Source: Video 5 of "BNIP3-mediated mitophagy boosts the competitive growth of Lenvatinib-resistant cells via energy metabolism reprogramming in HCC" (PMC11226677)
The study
The authors grow human hepatocellular carcinoma cells that are resistant to the drug lenvatinib together with drug-sensitive cells of the same line, and ask whether and how the two populations affect each other.

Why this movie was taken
It is a closer view (20X objective) of the basic mixed culture. Huh7R cells (lenvatinib-resistant, made by exposing Huh7 to rising lenvatinib doses for 6 months) are seeded at 1:1 with Huh7m cells (lenvatinib-sensitive Huh7 stably expressing mCherry). Red is mCherry and marks Huh7m; Huh7R carries no fluorescent label and is seen only in the grey transmitted-light image. mCherry is a cell label, not a reporter of activity or death. No drug treatment is mentioned for this movie. Single panel, high content imaging, started after cell attachment and run for 48 h; the methods give one image every 30 min, but the file has fewer distinct frames than that implies. No clock or scale bar is visible in the frames supplied.

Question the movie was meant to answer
How do the number, shape and condition of the red and the unlabelled cells change, if at all, while they share a dish?

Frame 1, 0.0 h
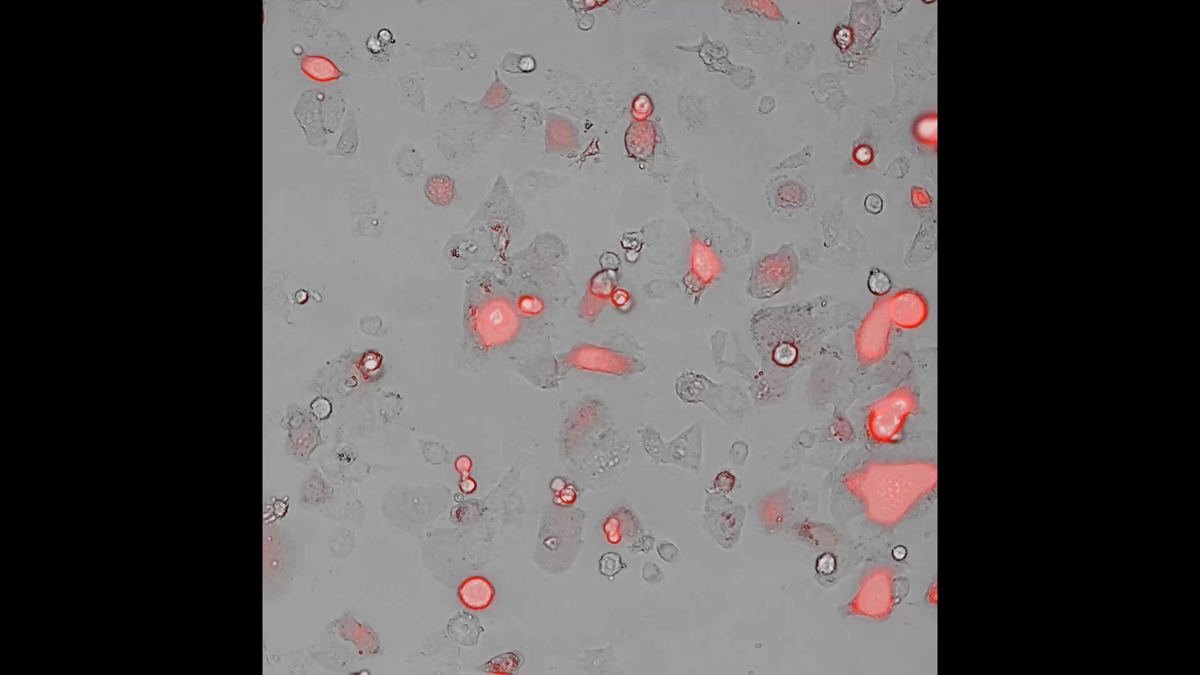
Two populations of one liver cancer line share this dish: lenvatinib-sensitive Huh7m cells, which carry mCherry, and unlabelled resistant Huh7R cells. Huh7 cells are epithelial; they spread on the substrate, divide and normally build cohesive islands. Lenvatinib blocks receptor tyrosine kinases, including VEGF and FGF receptors, and months of selection probably altered growth signalling, metabolism and secretion in Huh7R. Without drug treatment mentioned, the culture tests whether the two populations influence each other through secreted factors, contact, competition for space and nutrients, or engulfment.

The cells have attached but remain sparse, with bare substrate between small clusters, so crowding should not yet limit most of them. Many unlabelled cells lie thin and flat, while several strongly labelled Huh7m cells are broad or polygonal and some touch unlabelled neighbours. Both populations also include round, refractile cells, which could be poorly attached, preparing to divide or dying; one frame cannot separate these. Huh7m expression varies widely, so faint cells are hard to assign. Some weakly labelled cells hold mCherry-positive granules, perhaps protein in their own lysosomes or swallowed Huh7m debris. Small labelled round bodies beside other cells suggest that some Huh7m cells were already damaged at the start, a baseline for judging later loss.

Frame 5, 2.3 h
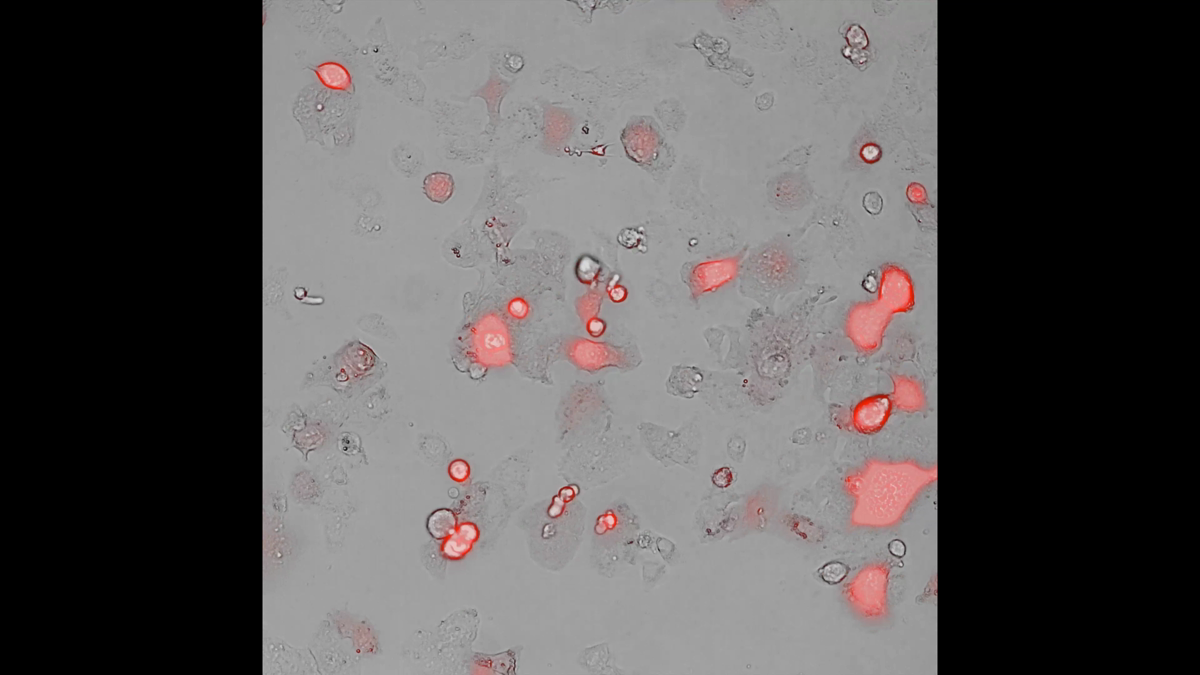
Both populations are still settling onto the dish: many cells remain flat and viable, and Huh7m cells show no widespread loss. Some rounded Huh7m cells were evidently not dying. One beside a broad labelled neighbour holds its shape until 1.8 h, then elongates, as expected if adhesions form and actin drives spreading. Another Huh7m cell extends toward a weakly labelled neighbour and reaches its edge, while an overlapping labelled pair pulls apart, probably by crawling.

A rounded Huh7m cell becomes two bright lobes by 2.3 h, now against a round unlabelled cell. This may be division, but the sudden shift in position means that drift of a loose cell, or blebbing, remains possible.

On a large, faint, flat cell, a round cell loses its refractile outline from 0.6 h and merges visually with its host. It could be spreading over that cell or being internalised; engulfment is unproven without depth information. Elsewhere, a small labelled body leaves its neighbour after 1.8 h, probably detached debris or a dead cell.

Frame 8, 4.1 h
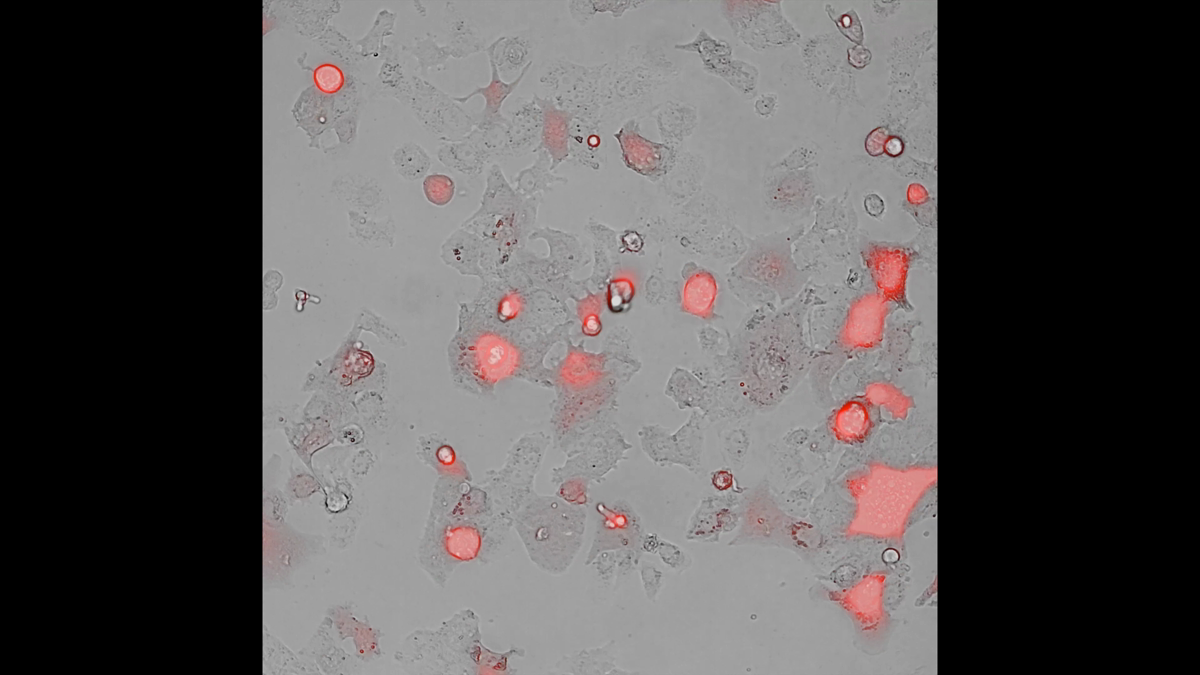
Both populations are still remodelling their adhesions, and rounding often proves reversible. One Huh7m cell at the edge of a labelled cluster balls up by 3.5 h and is flat again by 4.1 h, probably rebuilding its grip. Its oval neighbour stays round with small knobs at its edge, which could be blebs. Among unlabelled cells, a compact one near the large granular cell flattens and sends out thin margins; transmitted-light focus also sharpens at 4.1 h, so finer edges and granules need not be new.

Other Huh7m cells contract late. A spindle-shaped one on an unlabelled neighbour becomes a sphere, and the cell that had reached a weakly labelled neighbour withdraws into an oval. Mitotic entry, loosened adhesion or early injury are all possible; mCherry stays bright, so neither has obviously lost membrane integrity.

The two-lobed Huh7m cell is now one round body, which weakens the earlier division reading and favours blebbing or overlapping cells. No killing is evident yet.

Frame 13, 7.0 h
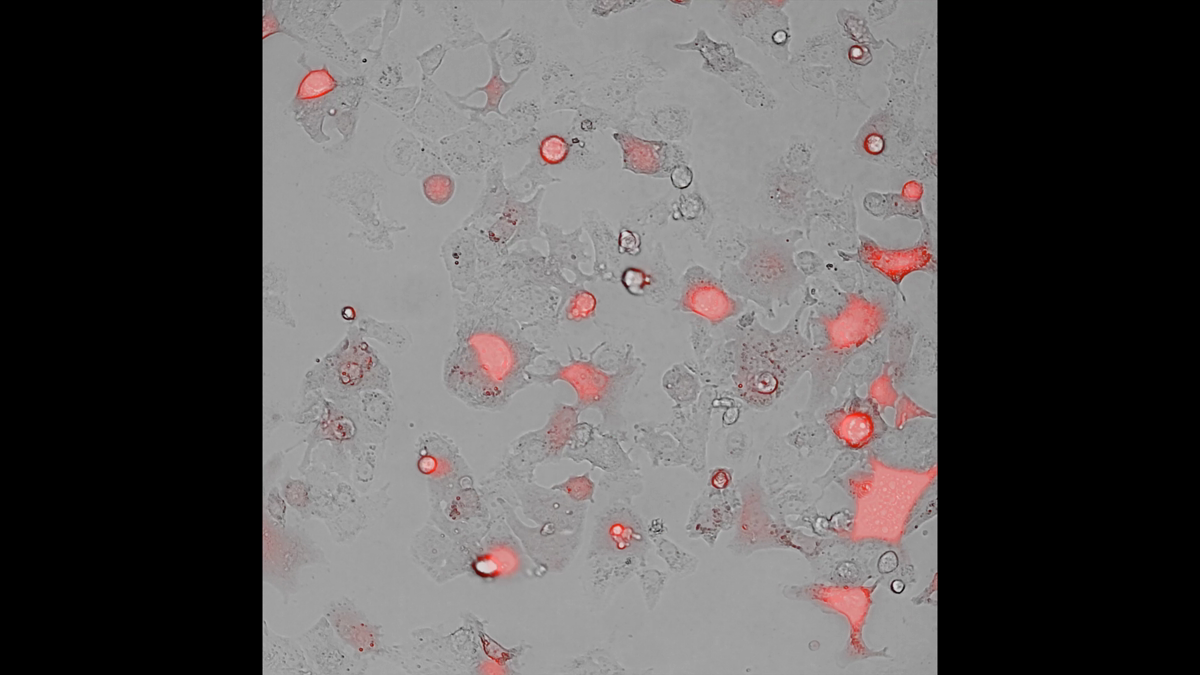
Cells in this sparse culture now take different paths: some regain their grip, while a few Huh7m cells round up, bleb or vanish. The Huh7m sphere on an unlabelled neighbour spreads again by 5.9 h as one cell, and the contracted oval also broadens, so the earlier roundings were probably temporary loss of adhesion. The unlabelled neighbour itself contracts at 5.3 h and reflattens, so this cycling is not confined to one population. A faint, flat Huh7m cell becomes a smooth sphere by 5.9 h and stays round; its mCherry brightens probably because it thickens, and entry into mitosis is the likeliest reading.

Near the centre, a faint Huh7m cell draws in by 5.9 h and breaks into rounded lobes by 7.0 h, which could be cytokinesis with blebbing or apoptosis. Two small, bright Huh7m bodies that had sat on and beside it are gone by 5.9 h, as expected of loose or dead cells. Another Huh7m cell, knobbly at 5.9 h, becomes blurred beside a refractile body, as if lifting off, though no trigger is visible. A round unlabelled cell on the large granular cell now sits within its outline; internalisation or simple overlap could explain this.

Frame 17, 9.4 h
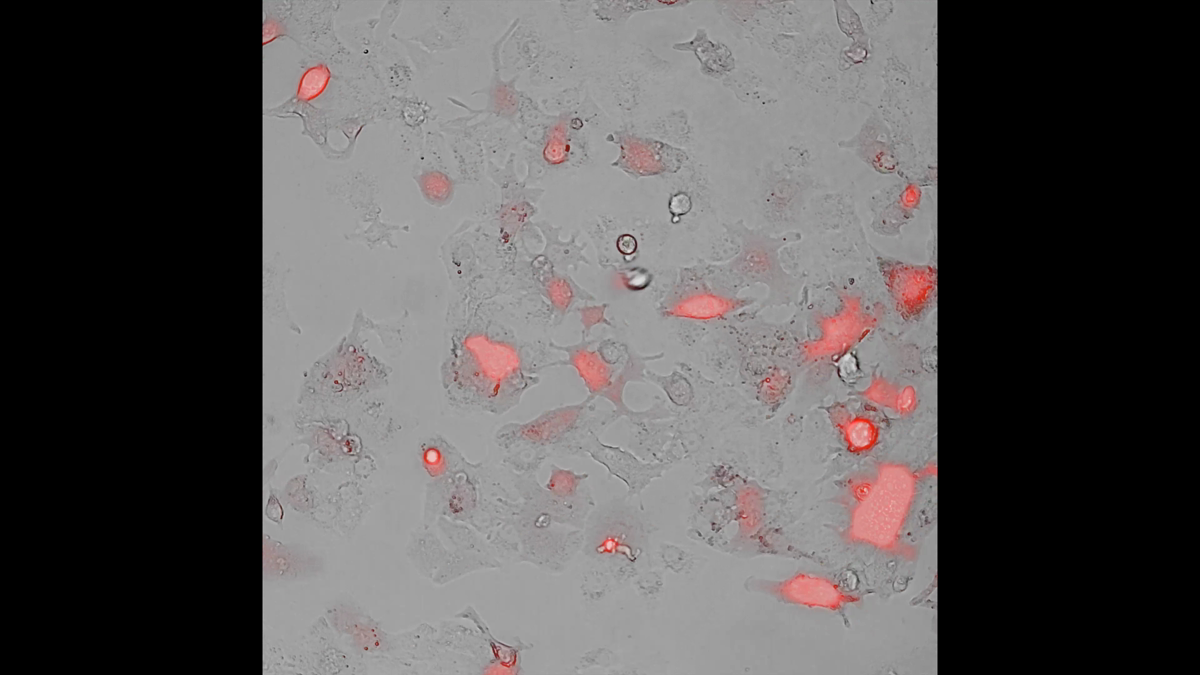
The culture is dividing while it loses a few cells. The lobed Huh7m cell near the centre resolves by 7.6 h into two smaller labelled cells, joined at first by a thin strand, which stay attached and separate, so its lobes were probably late cytokinesis with cortical blebbing. The Huh7m sphere that had rounded by 5.9 h cleaves by 8.8 h into two touching lobes; at 9.4 h one daughter is flattening while the other is still round, so this rounding was mitotic and cleavage took up to about three hours. An unlabelled cell likewise rounds up by 7.6 h and becomes a doublet at 8.8 h, but only one flattened cell is clearly traceable at 9.4 h, so its division is unconfirmed.

The round cell over the large granular cell shows faint mCherry, shifts to the edge, blebs, then flattens by 9.4 h. Its recovery favours overlap over engulfment and shows that blebbing need not mean death.

Loss continues elsewhere: the blurred Huh7m cell is gone by 7.6 h, as expected after detachment. A bright, irregular Huh7m body lying on a faint flat cell keeps changing its lobes, as it has since the start, so it is probably debris or a dying cell, not a new death. Nothing here identifies resistant neighbours as the cause.

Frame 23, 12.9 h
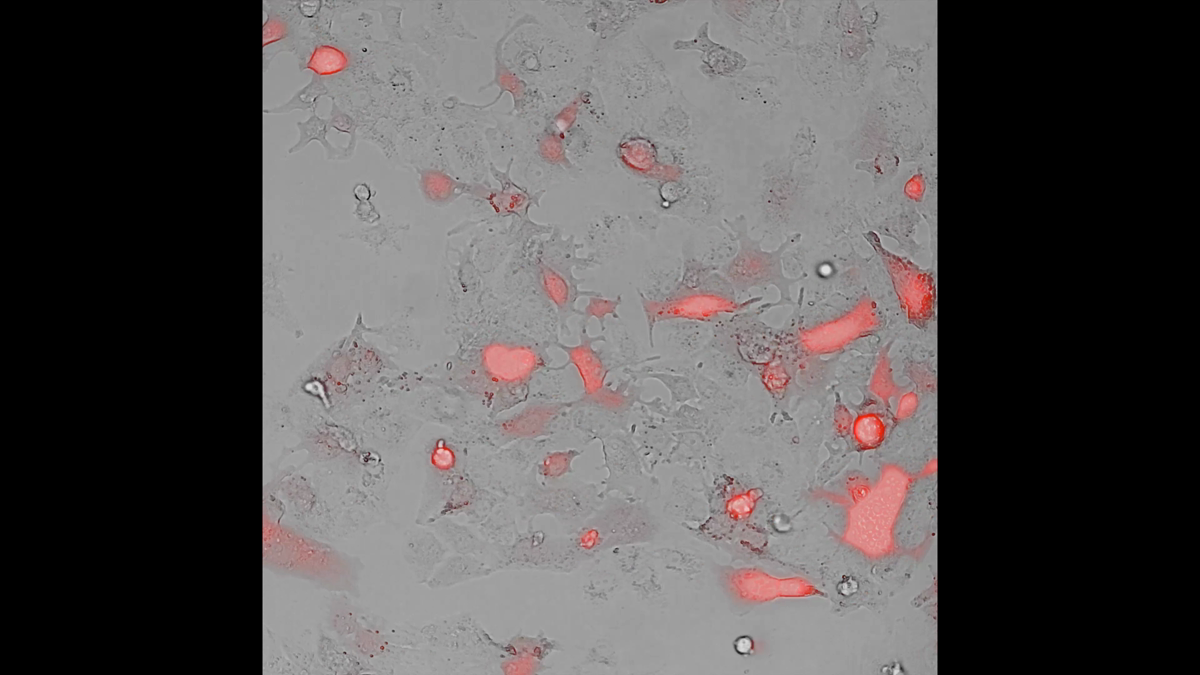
Loss, recovery and migration run side by side, and none belongs to one population. The daughters of the Huh7m cell that cleaved at 8.8 h stay in contact, one spread and one round, until the second starts flattening at 12.9 h. A broad Huh7m cell crawls in across the field border from 11.1 h, so labelled numbers here also change by migration.

Among the granules of a large cell, a faint Huh7m cell stays elongated until 10.5 h, contracts into a brighter body by 11.1 h and then blebs. Strong actomyosin contraction fits, through failing adhesion or early apoptosis. Thickening would concentrate mCherry in view, and the granular margins retract too, so engulfment cannot be read from this.

The irregular Huh7m body lies against a faintly labelled flat cell, which rounds by 11.1 h, becomes two-lobed at 12.3 h and flattens by 12.9 h. Mitosis or reversible contraction fits, since two daughters are not clearly traceable. A compact, strongly labelled remnant remains over it, either stuck to the surface or taken up.

One large Huh7m sphere stays round and bright throughout, longer than ordinary mitosis usually lasts; mitotic arrest or poor adhesion is possible. At 12.9 h a granular cell overlapping a spread Huh7m cell balls up against it. Most other Huh7m cells remain spread.

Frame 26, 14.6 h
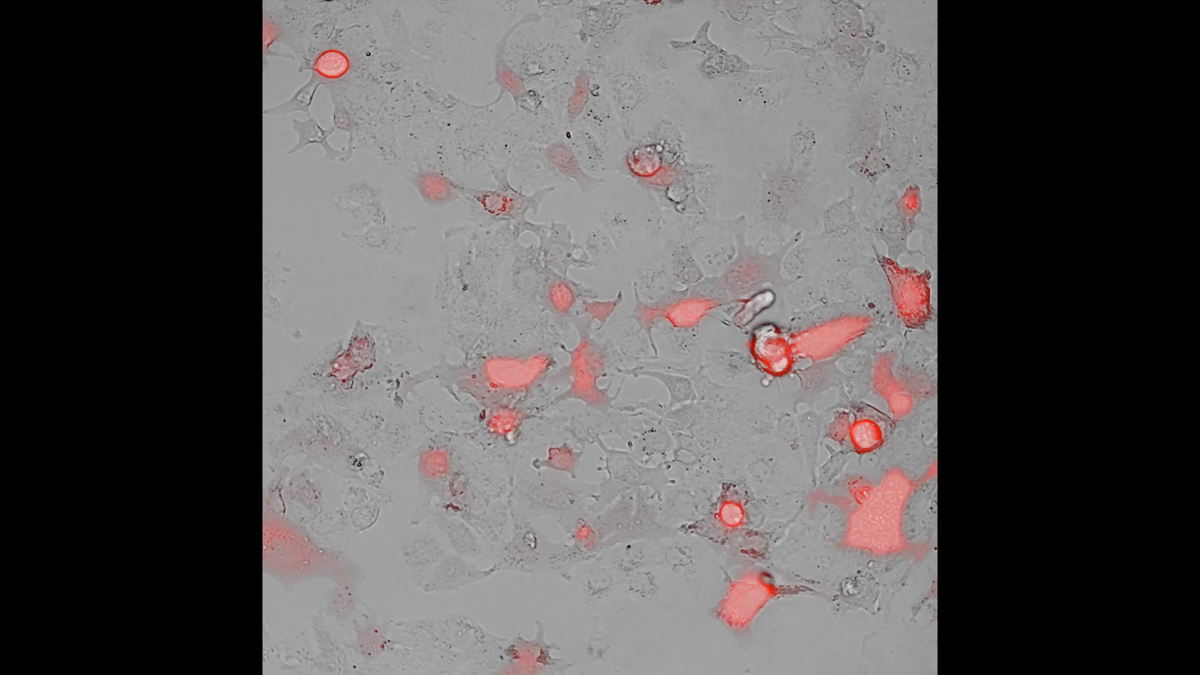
Contraction now involves both populations at one contact. A faint, granular Huh7m cell draws in by 14.0 h, leaving thin strands behind it, while the unlabelled cell it touches also pulls in its margins. By 14.6 h they form one compact refractile mass with small blebs against a broad Huh7m cell that stays spread. Shared loss of adhesion or joint injury fits; one cell enclosing the other is possible, but overlap looks the same. Two other faint, flat cells, one of them clearly Huh7m, shrink into knobbly bodies between 14.0 and 14.6 h.

The blebbing cell among the granules is now a smooth, bright sphere, so its membrane still holds mCherry, though its fate is open. Another round, blebbed Huh7m cell has flattened again. A polygonal Huh7m cell rounds smoothly, perhaps for mitosis. The daughters of the 8.8 h division have both spread and crawled apart by 14.0 h, so that division gave two adherent, motile cells. The large sphere is still round, and the granular cell that balled up against a spread Huh7m cell remains round there.

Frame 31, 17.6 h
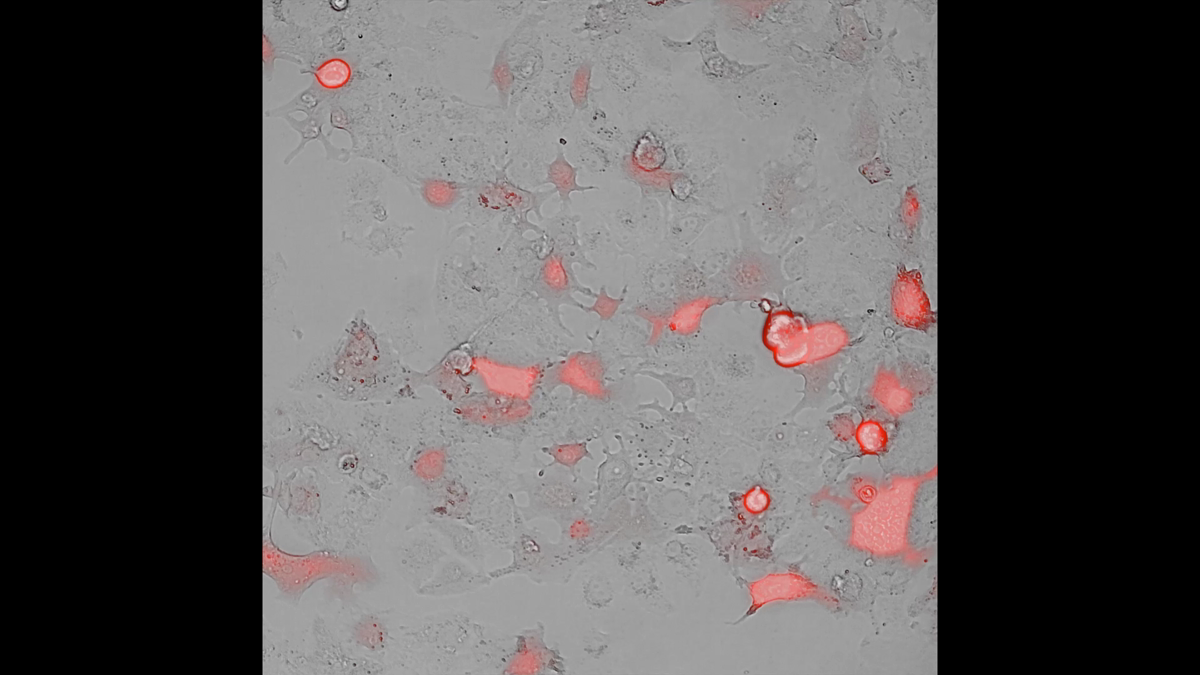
Most contracted cells are recovering rather than dying. The two faint granular cells I described as shrinking into knobbly bodies have reflattened, one by 15.8 h and the other by 16.4 h, so their contraction was probably a temporary loss of adhesion. Other Huh7m cells remain motile: one near the large granular cell stretches and crawls sideways behind a new margin, and another becomes star-shaped.

The blebbed mass against the broad Huh7m cell becomes a smooth, bright oval by 16.4 h, then two-lobed at 17.6 h. Its retained mCherry argues against widespread membrane rupture, but division, overlap and one cell enclosing another remain open. The broad neighbour shortens, and a nearby refractile body gives way to small round remnants, perhaps cell debris.

The bright sphere among the granules slides toward the edge while the granular cell spreads beside it, favouring surface attachment over engulfment. The other long-lived spheres persist, without general Huh7m loss.

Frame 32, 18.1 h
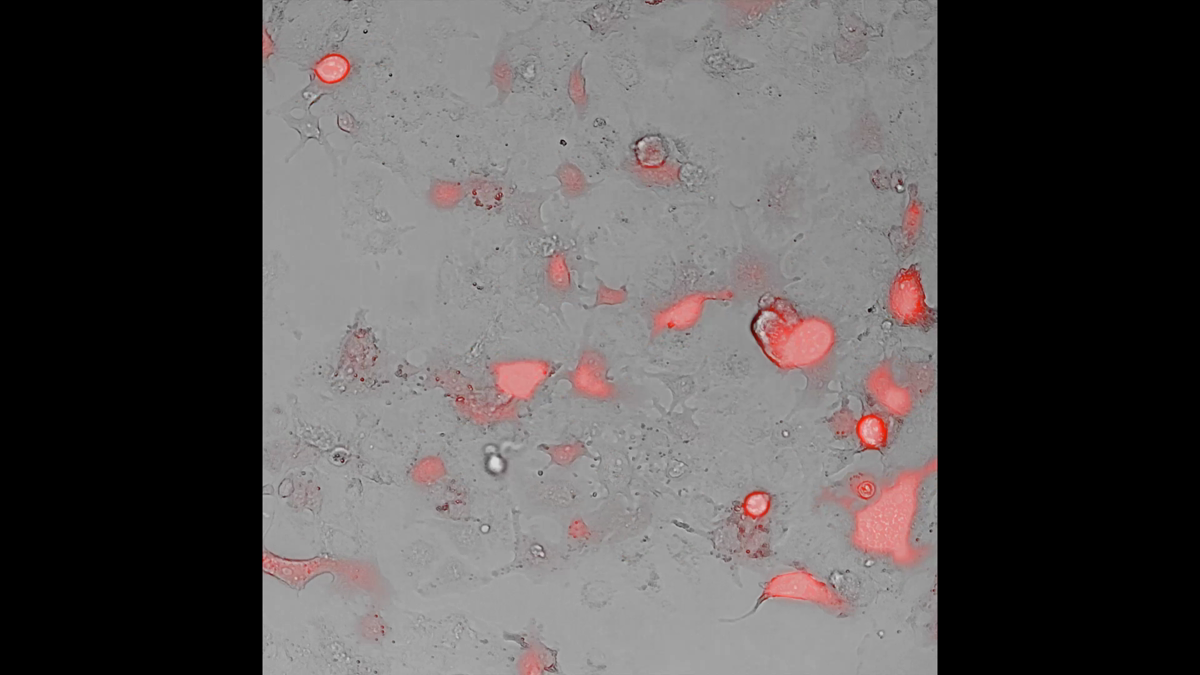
The contact between the blebbed Huh7m mass and its broad Huh7m neighbour changes fastest. In half an hour, the mass loses its two smooth, bright lobes and becomes ragged and refractile, with mCherry weak in its outer part, while the neighbour draws into a rounder body. The labelled cell may be flattening or leaking, or shifting to expose an unlabelled partner. The lobes have not yielded two distinct daughters, which weakens the division reading, but death or enclosure of one cell by the other is not established.

A round unlabelled cell leaves the edge of another broad Huh7m cell, which shortens. A bright, out-of-focus body now lies nearby, possibly that cell detached and floating, so loss is not confined to Huh7m. Elsewhere, star-shaped Huh7m cells and an unlabelled cell withdraw their arms, and a cell carrying mCherry granules becomes compact, probably through adhesion turnover. The long-lived spheres remain intact.

